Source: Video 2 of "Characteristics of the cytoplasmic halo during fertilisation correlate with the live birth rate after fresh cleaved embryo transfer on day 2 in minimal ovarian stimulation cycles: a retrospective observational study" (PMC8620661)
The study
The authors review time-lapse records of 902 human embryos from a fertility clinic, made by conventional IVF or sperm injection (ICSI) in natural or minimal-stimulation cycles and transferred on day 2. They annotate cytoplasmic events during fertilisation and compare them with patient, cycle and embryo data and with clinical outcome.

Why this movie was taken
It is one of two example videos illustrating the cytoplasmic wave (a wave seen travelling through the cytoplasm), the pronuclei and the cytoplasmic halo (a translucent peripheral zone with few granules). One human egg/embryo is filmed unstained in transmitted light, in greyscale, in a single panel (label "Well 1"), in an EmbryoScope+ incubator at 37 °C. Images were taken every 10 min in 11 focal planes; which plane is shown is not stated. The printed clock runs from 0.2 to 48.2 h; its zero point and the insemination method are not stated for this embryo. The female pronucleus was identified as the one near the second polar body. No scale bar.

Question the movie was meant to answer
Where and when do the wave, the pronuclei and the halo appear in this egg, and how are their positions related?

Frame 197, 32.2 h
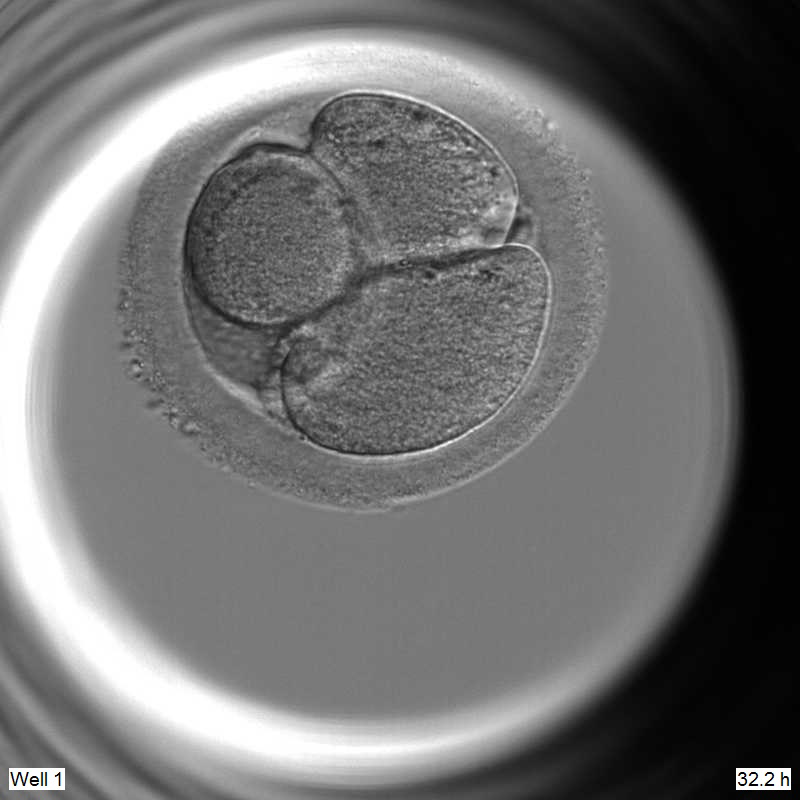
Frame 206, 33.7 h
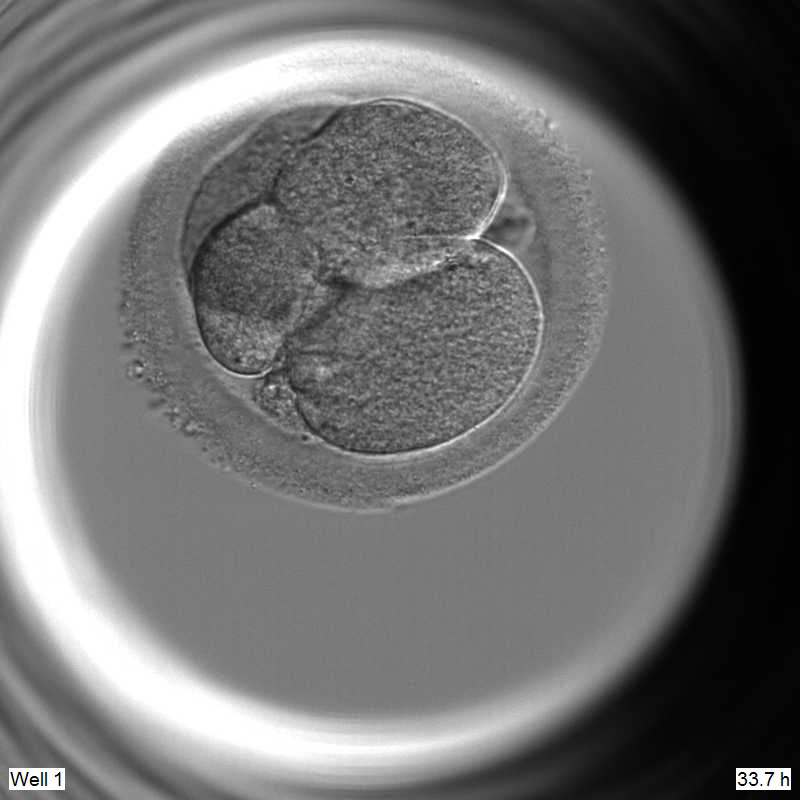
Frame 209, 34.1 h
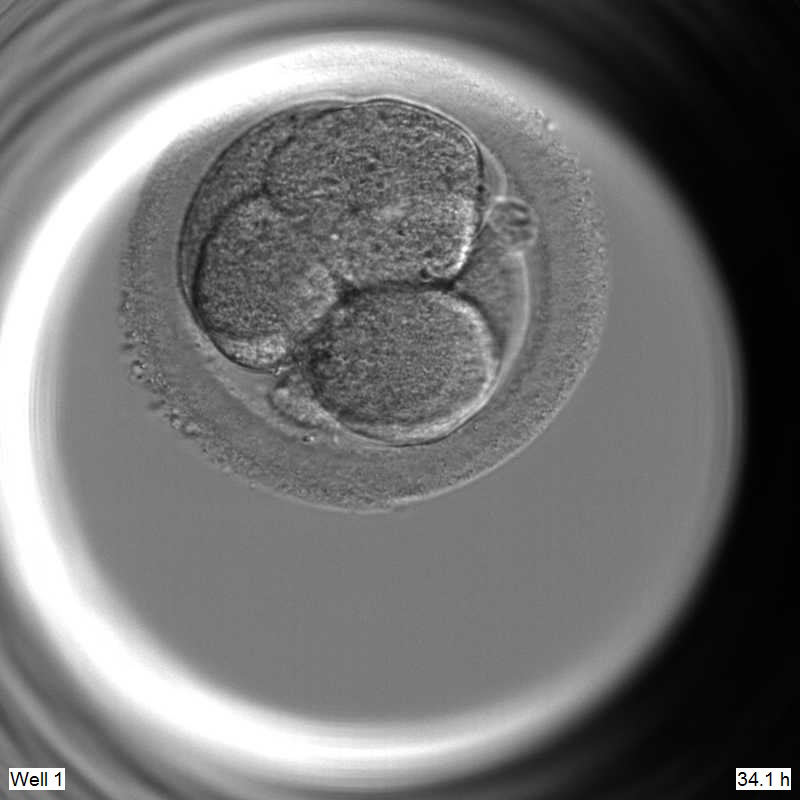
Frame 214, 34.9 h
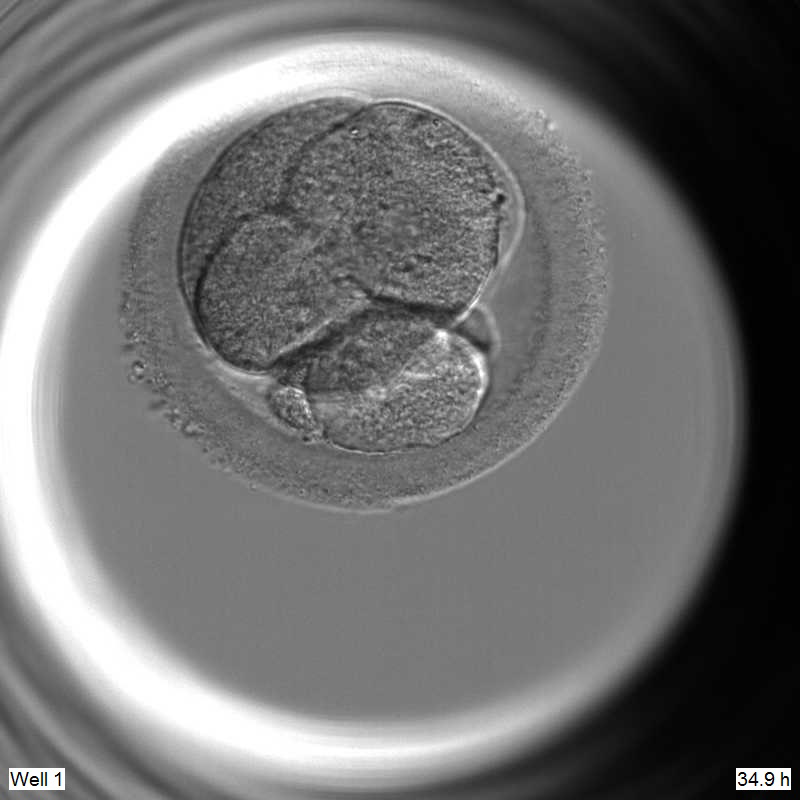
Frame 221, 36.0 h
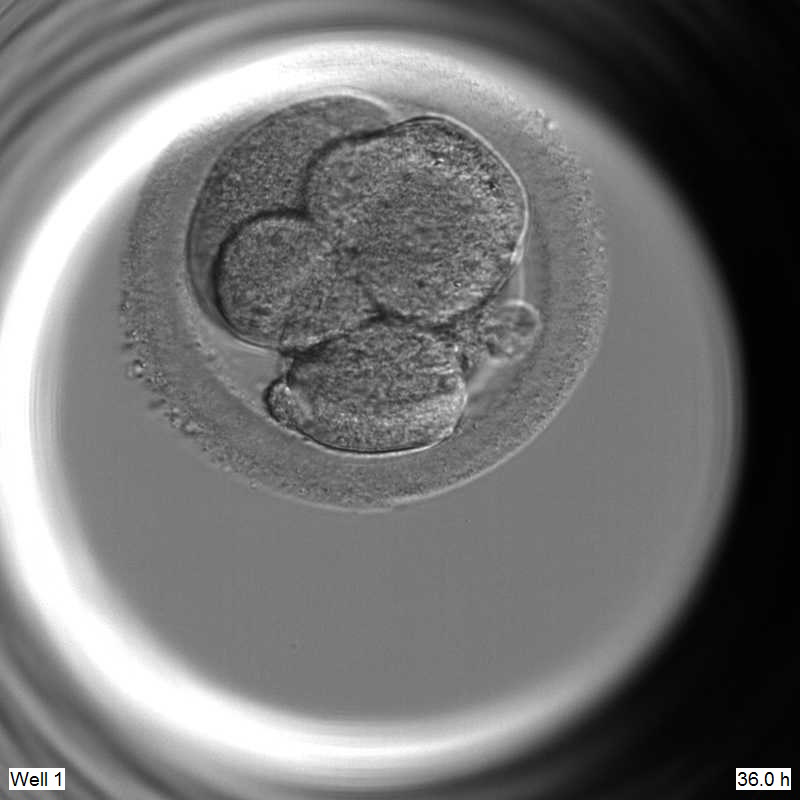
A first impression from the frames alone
One blastomere probably divides directly into three cells. Seen: a dim granular area appears with the furrow at 32.1 h, gains a smooth edge and persists as a sharply bounded body while the other blastomere is still undivided. Known: direct division into three, usually through a tripolar spindle, occurs in human embryos and often yields aneuploid cells. Inference: one parent produced all three. The single plane leaves a large fragment or joined lobe possible.

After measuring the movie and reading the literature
One cell of a two-cell embryo splits three ways
In this one filmed human embryo, one of the first two cells appears to have divided into three bodies at once while its sister divided into two, a well-known division error that the paper does not mention; whether all three have nuclei could not be tested.

The two-cell embryo in Video S2 has one smooth upper-left blastomere (P1) until 32 h, with only small fragments in the cleft. At 32.1 h a furrow separates a left body (A) from an upper-right body (B), and a dim, smooth-edged body (C) appears behind A. The sister is still whole; it divides into two at about 34.0 h. So 1 of 2 second divisions in this one embryo looks three-way.

First, the limits. There is one focal plane and no nuclear stain. Frame averaging showed pronuclei but no clear nucleus in A, B or C, and worked poorly on two-cell nuclei. An edge test between A and B is positive only at frames 198-200; it then falls to baseline and stays mixed, although by eye A is sharply round at 230-262. Nuclei, spindle and chromosomes are therefore untested.

The dim body itself is real. The A/C edge score was 12 +/- 3 before, 33 in the first frame, and about 35 (minimum 25) through frame 207. In the undivided sister it stayed at 6-11 and jumped to 38 when that cell divided. Four of 65 later frames dip below the baseline maximum, but the edge is continuous in the kymograph. Drift was under a pixel, with no repeated frames. A slides across C while C's outer edge stays put, and C's borders are later seen through A and B.

C is about the size of a blastomere. Rough volumes are P1 9.9, A 1.6, B 3.0-5.0, C 5.4; the daughters sum to 10.0 or 12.0 depending on frame, so exact conservation is not shown. At 10.6 h after birth C rounds up and a second outline appears, most simply its own division.

The main rival is two true daughters, C and A+B, with A an anucleate piece or a furrow that partly regressed. I put three separate bodies at about 85%, three nucleated cells at 50% and a tripolar spindle at 45%.

In Video S1, the only other movie, both blastomeres divide into about two bodies each.

Fig. 1, Additional file 1 and the passages read do not mention the event; the video is cited only for its halo. Direct unequal cleavage at the second division is well known: 9.1% of 21,261 embryos, with a published video and poorer development, and tripolar divisions at this stage have been matched to chromosome maps. The first reader saw correctly and hedged fairly. This is an unreported but ordinary example, with nothing new left over.

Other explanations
1) Two true daughters (C and A+B), with A an anucleate piece or lobe pinched from B, or a furrow that briefly regressed: about 0.35 in all (about 0.08 that A never becomes a separate body). For: the A/B edge score falls back to baseline at 201-205 and stays mixed; the border is indistinct by eye at 202-214; A is small and not seen to divide by 48.2 h; furrows in Video S1 also seem to regress. Against: dark gap at 198-200; A round and sharply outlined by eye at 230-262. A tilted contact between overlapping cells would also hide the edge.
2) C is a joined lobe or the out-of-focus rim of A: about 0.03. Against: A slides over C at 200-206 while C's outer edge stays; C is seen through A and B and later changes shape alone.
3) C was already separate before 31.9 h: about 0.04. For: fragments and a lobe at lower left from frame 130 to 180. Against: small and beside P2; no edge in P1 at 170-195.
4) Two very fast successive divisions: not separable at 10-min sampling.
5) Imaging artefact: argued against by a check, the silent P2 control and a check.

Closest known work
Nearest: PMC5132229 (opened): 21,261 EmbryoScope embryos; DUC-2, one two-cell blastomere dividing into three, in 9.1%, with its own video S2; blastocyst formation 18.8% versus 61.0% without DUC, euploid rate 19.5% versus 45.6% (day-3 biopsy). Same: stage, two-to-five-cell pattern, instrument family. Differs: they required visible nuclei in daughters, not met here. Left as new: nothing beyond one more, less complete example.
PMC5575028 (opened): time-lapse tripolar divisions at the two-cell stage with single-cell chromosome maps. Same: three daughters at the second division. Differs: genetic proof; here only shape.
PMC11180787 (not opened, search listing only): zygote to three cells, one division earlier.

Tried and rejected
A/B edge score on three lines: positive only at about 198-200, otherwise mixed; counts against lasting A/B separation, so probabilities were lowered.
Volume conservation: sum 10.0 or 12.0 against a parent of 9.9 depending on frame; at frame 248 A+B is 6.6, not half of P1. Kept only as evidence that C is large.
Frame averaging for nuclei: weak positive control at the two-cell stage; neither proof nor disproof.
B's division at 285-287 as a second three-way split: too much overlap to call.
Final cell count at 48.2 h: not attempted.

